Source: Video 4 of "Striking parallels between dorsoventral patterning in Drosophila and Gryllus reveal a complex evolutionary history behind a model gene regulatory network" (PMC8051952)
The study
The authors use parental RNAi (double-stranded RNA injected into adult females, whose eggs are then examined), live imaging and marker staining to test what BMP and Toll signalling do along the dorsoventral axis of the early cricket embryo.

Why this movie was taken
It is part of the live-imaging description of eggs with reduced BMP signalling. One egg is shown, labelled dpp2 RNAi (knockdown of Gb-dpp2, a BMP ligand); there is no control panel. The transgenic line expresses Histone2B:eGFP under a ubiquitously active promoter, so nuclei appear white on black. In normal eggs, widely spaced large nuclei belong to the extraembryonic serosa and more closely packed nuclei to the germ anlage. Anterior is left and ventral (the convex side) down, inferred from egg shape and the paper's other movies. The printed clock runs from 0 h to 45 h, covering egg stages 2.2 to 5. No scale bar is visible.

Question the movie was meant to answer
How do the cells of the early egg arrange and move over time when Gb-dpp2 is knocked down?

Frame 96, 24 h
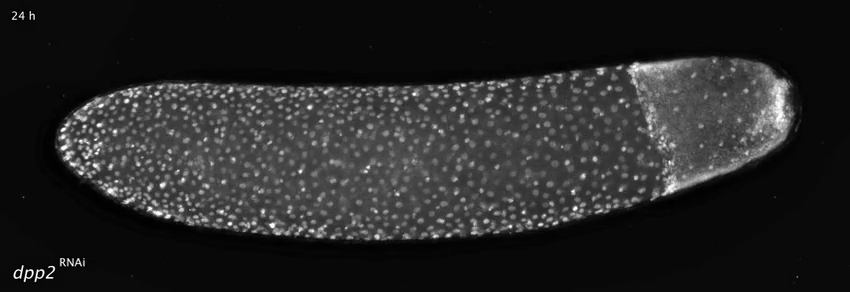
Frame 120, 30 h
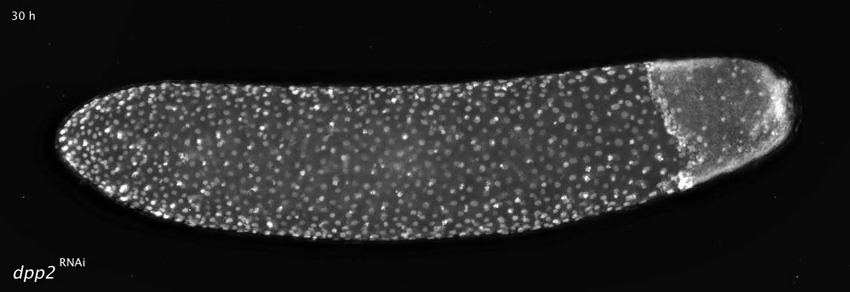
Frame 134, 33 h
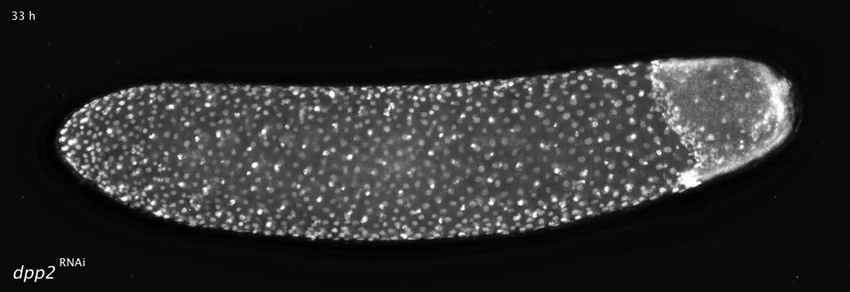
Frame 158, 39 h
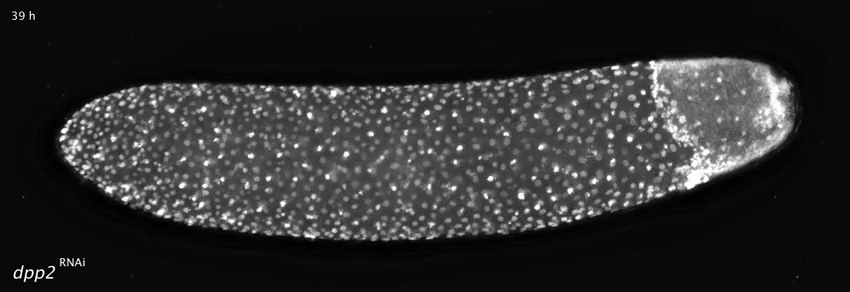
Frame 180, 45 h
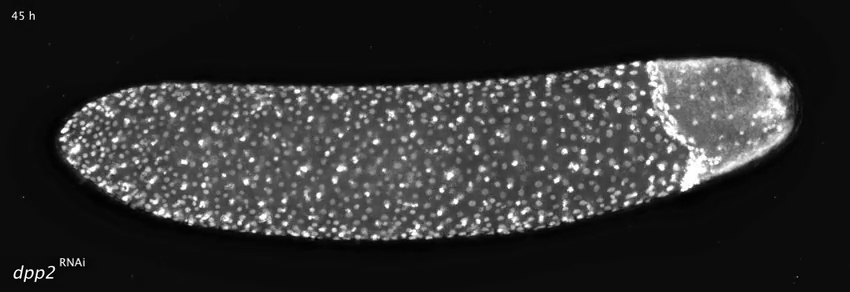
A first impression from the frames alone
A dense ventral knot persists at one point of the rim. Seen: from about 27 h rim nuclei pile into a bright knot at the ventral edge, which enlarges by 33 h and remains to 45 h; the dorsal end never forms a comparable mass. Inference: an embryo that had entirely lost dorsoventral polarity should have a rim alike on all sides, so the knot may report residual polarity, incomplete knockdown or mechanical effects of egg curvature. It may also be yolk cells collecting at the margin rather than rim cells, or a fold seen edge-on.

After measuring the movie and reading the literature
Nuclei pile up at one egg's ventral rim
In one of six filmed cricket eggs with a knocked-down patterning gene, nuclei pile into a lasting clump on the belly side of the embryo's rim; the cause is untested, but it sits on the side where the paper shows that a ventral midline survives.

The link between this knot and dorsoventral polarity is untested: no marker was imaged in this egg, and no such one-sided, persistent knot appears in 0 of 5 other knockdown eggs. What follows separates what is seen in one egg from what is inferred.

Seen. After BMP signalling is reduced, the germ anlage becomes a dense cap that retreats to the posterior pole. In this egg the ventral end of its rim turns into a bright wedge from about 21-24 h and a rounded clump of nuclei by 27-30 h, which stays until 45 h. It moves with the rim and stalls with it near x = 690. At 30-33 h its peak is 1.6 times the neighbouring tissue, against 1.1-1.2 dorsally. Serosal nuclei at the two egg edges are about equally bright, so focus or tangential view alone should have given two knots.

Limits. Before about 18 h the dorsal rim was the brighter of the two. Ventral area dips before it grows, and late in the film the dorsal rim partly catches up (570 against 413 px at frame 179). The film brightens and the knot saturates, so the contrast is best trusted at 24-33 h.

Other eggs. The second dpp2 egg, which condenses ventro-posteriorly, has no knot. The tkv egg seemed by eye to have a ventral cluster, but its dorsal end is as bright or brighter at frames 120-132. The three Toll1 eggs have paired spots.

Inferred. The paper shows, in other fixed embryos, that ventral identity survives: twist is confined to the ventral rim and sim reaches it after tkv knockdown, and a dpp2 embryo keeps midline sim. The knot may therefore sit where this midline meets the serosa (about 45%). Crowding at the end of a tilted, slowing rim is nearly as likely (35%). Which cells form the pile is unknown; my size measurement was too sparse.

Standing. Retained ventral polarity is already in the source paper. The knot is not described in the text or figures I opened, and the legend calls this border free of dorsoventral asymmetry, which the late frames of this one egg do not bear out. That is a small qualification of a legend and agrees with the paper's main conclusion. Ventral views with twist, sim and serosal markers at stages 4-5, and scoring of many filmed dpp2 eggs, would decide between polarity, crowding and a single-egg accident.

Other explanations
1. Mechanical crowding at the ventral end of the tilted rim, without special fate: 35%. For: area grows as the margin slows and stalls at about 30-36 h; tkv and Toll1 rims also bunch transiently. Against: bunching there is two-sided. Not tested: any force or curvature test.
2. Yolk or serosal cells collecting at the rim: 10%, compatible with either. For: tkv cluster nuclei look serosa-sized. Against: the early wedge looks continuous with fine rim nuclei. My size measurement (5-7 blobs a frame, medians 0.8-1.8 px) does not decide.
3. Rim or fold seen edge-on: 5%. For: every rim brightens at the outline. Against: the equally tangential dorsal end is weaker with serosal brightness matched. A fold is not excluded without depth.
4. Local damage or dying cells in a single egg: 5%. For: seen in one egg only. Against: gradual growth, moves with the rim.

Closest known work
PMC8051952 (source, opened): nearest known result. Same knockdown and egg; it shows retained ventral midline and a ventral anterior twi domain, in fixed embryos. Left as new: only the lasting nuclear pile at the ventral rim in this one egg, and that the rim in its late frames is not symmetric as the legend says. PMC4423117 (Oncopeltus, opened, passages): dpp knockdown there ventralises completely; no rim knot in the passages read. Not opened, title/abstract only: PMC9259616 (Gryllus blastoderm nuclei), PMC6047830 and PMC4786423 (Tribolium extraembryonic tissue).

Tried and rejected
Edge-on view or focus bias as the sole cause: unlikely. Display gain: explains late brightness, not the asymmetry at 24-33 h. A repeat in tkv looked positive by eye but ventral was not above dorsal when measured. Nuclear sizing: too few blobs. Two kymograph scripts failed and were redone. Six literature searches returned no title or opening about a ventral rim knot. My earlier '60%' for the polarity reading is lowered because of the 0 of 5 repeat.

